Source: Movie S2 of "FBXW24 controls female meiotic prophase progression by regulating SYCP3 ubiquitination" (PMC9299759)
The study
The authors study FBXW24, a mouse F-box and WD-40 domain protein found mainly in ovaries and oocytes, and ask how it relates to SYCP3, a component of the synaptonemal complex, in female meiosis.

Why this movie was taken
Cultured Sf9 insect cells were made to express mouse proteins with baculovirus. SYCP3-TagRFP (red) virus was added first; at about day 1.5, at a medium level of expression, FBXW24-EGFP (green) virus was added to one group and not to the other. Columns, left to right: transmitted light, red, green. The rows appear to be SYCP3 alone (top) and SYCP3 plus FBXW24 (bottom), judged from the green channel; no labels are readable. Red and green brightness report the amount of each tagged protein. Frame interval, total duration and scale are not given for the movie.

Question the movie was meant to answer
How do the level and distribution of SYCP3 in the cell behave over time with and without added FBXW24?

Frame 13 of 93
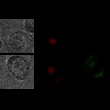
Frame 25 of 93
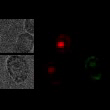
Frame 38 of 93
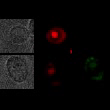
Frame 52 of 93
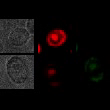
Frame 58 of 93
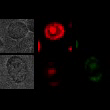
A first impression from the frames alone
SYCP3 fills a single inner core first, then an outer shell that keeps rising outside a core of nearly fixed size. Seen: one compact SYCP3 focus appears first (frames 6-16). An arc follows on one side (19-25), closes into a ring by 34-38, and brightens until it rivals the core (62-91). The core's apparent size hardly changes, and a dark zone usually separates the pools. Established: SYCP3 self-assembles and binds DNA. Baculovirus-infected nuclei contain a DNA-rich virogenic stroma surrounded by a clearer ring zone. Inference: the core may be SYCP3 captured on viral or host DNA in the nucleus, the dark zone the DNA-poor ring zone, and the shell cytoplasm filled once nuclear sites or import are limiting. A shell that keeps rising also argues against a simple condensate that buffers the surrounding concentration. Core saturation and possible edge-processing artefacts limit both readings.

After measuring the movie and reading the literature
Bright SYCP3 core with a brightening outer shell
In one insect cell making a mouse meiotic protein, a compact bright core shows first and an outer shell then brightens around it; the published figure of the same cell already shows a faint shell at 1 hour, so at least part of the "core first" order comes from how dim signal is displayed.

What would decide the question is missing. There is no DNA or nuclear-envelope marker, no TagRFP-only cell, no unclipped data and no second SYCP3-only cell. Everything about compartment and mechanism is therefore untested, and the sequence rests on one cell.

In that cell the pattern is real. A compact red focus brightens from 39 at frame 8 to 231 at frame 25. An outer signal then appears on one side and becomes a cell-shaped oval by frames 33-36. A dip about 5 px from the core centre persists through frame 84, in 5-7 of 12 directions.

Three limits change its meaning. First, the file holds 33 distinct images, stores red in 2-px blocks and clips black and white. Second, the core is clipped from about frame 25. Before that its half-maximum area stays at 22-31 px during a sixfold brightening, near the resolution limit. Later core filling cannot be measured, so the argument against a buffering condensate has no basis.

Third, the order is at least partly a display effect. Figure 4I prints the same cell at better quality, and its 1 h panel, matched by eye to frame 13, already shows a faint ring where the movie gives about 2 grey levels. A constant ratio with a black-level offset fits somewhat better than one without, but with an extra parameter on eight points, and it misses frames 13, 18 and 25. Against a pure display effect, the shell/core ratio rises to 0.09 by frame 25, and the FBXW24 cell shows peripheral red at frame 8 at a core level where the SYCP3-only cell shows almost none. A modest true lag is therefore possible.

In the one FBXW24 cell, FBXW24-EGFP also has a core and peripheral patches, matching red once a near-constant shift is removed in 10 of 10 images. Cell anatomy could set this layout, but FBXW24 binds SYCP3 and may follow it. Supplementary Figure 10 shows other Sf9 cells with lobed or reticulate red, so a clean bullseye may not be typical.

The virogenic-stroma idea is possible: infected Sf9 nuclei have stroma and a ring zone, and SYCP3 fibres engage DNA. SYCP3 also self-assembles when overexpressed, and nothing here separates the two.

The paper prints the pattern and describes rising intensity and growing aggregates, without discussing core against shell. The best account, at about 55%, is ordinary accumulation in a compact body and the cell periphery, with clipping exaggerating the order.

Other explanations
1) Real sequential filling: nuclear DNA or virogenic-stroma sites first, then cytoplasm (about 20-25%). For: the rising shell/core ratio and the misses of the offset model; SYCP3 fibres engage DNA; infected Sf9 nuclei have a virogenic stroma and ring zone. Against: faint ring at 1 h in Fig 4I; no DNA marker; ratios after frame 25 are invalid because the core is clipped.
2) SYCP3 self-assembled aggregate or inclusion without DNA capture (about 15% as a separate account; it also overlaps with the best reading). For: the authors call them big SYCP3 aggregates; SYCP3 forms fibres when overexpressed in mammalian cells. Against: one round body of constant displayed size rather than fibres, though fibres could not be resolved here.
3) Dark zone as sharpening or compression undershoot (about 10% as sole cause of the dark zone only). For: heavy clipping and 2-px blocks. Against: the gap lies about 5 px out, is uneven with direction, and appears in Fig 4I. Both may come from one processed stack, so it is not excluded.
4) Core is the nucleolus or the whole nucleus rather than stroma: not testable here.
The argument against a buffering condensate cannot be made: the dense phase is clipped, and the shell may be another compartment.

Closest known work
Nearest: PMC9299759 (opened, source): same cell, pattern visible in Fig 4I, described only as rising intensity and aggregates. What is left as new is only the description of core against shell and its possible order in 1 cell.
PMC4102245 (opened, passages): SYCP3 in somatic cells forms fibre-like assemblies, binds DNA; no insect cells, no time course.
PMC6833220 (opened, passages): SYCP3 fibres form on overexpression and incorporate DNA in vitro; no core and shell in cells.
PMC5552856 (opened, passages): infected Sf9 nuclei with virogenic stroma and ring zone, GFP-lamin moving into the ring zone; same proposed compartments, different protein.
PMC7019957 (opened, passages): OR-GFP in AcMNPV infection is diffuse in the cytoplasm, then migrates to the nucleus and condenses with viral DNA; similar capture idea, opposite order.
PMC6096571 (opened, passages): tagged SYCP3 in mouse germ cells; no comparable pattern in the passages returned.
The searches run (titles and abstracts only) returned no paper on SYCP3 core-then-shell filling in Sf9 cells.

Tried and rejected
Core growth and shell/core ratio after frame 25: unmeasurable (clipping). Buffering test: not possible for the same reason. Direct green/red overlay in the bottom row, which suggests separate pools: rejected, because a near-constant shift of 6 px vertical and 4-5 px horizontal removes most of the mismatch and a similar offset appears by eye in Fig 4I; a crop misregistration is likely but not proven. Transmitted-light radial profile for a nuclear boundary: nothing clear beyond a weak dark rim at the cell edge, so it does not support the nuclear assignment. Other movies as controls: no Sf9 cells.

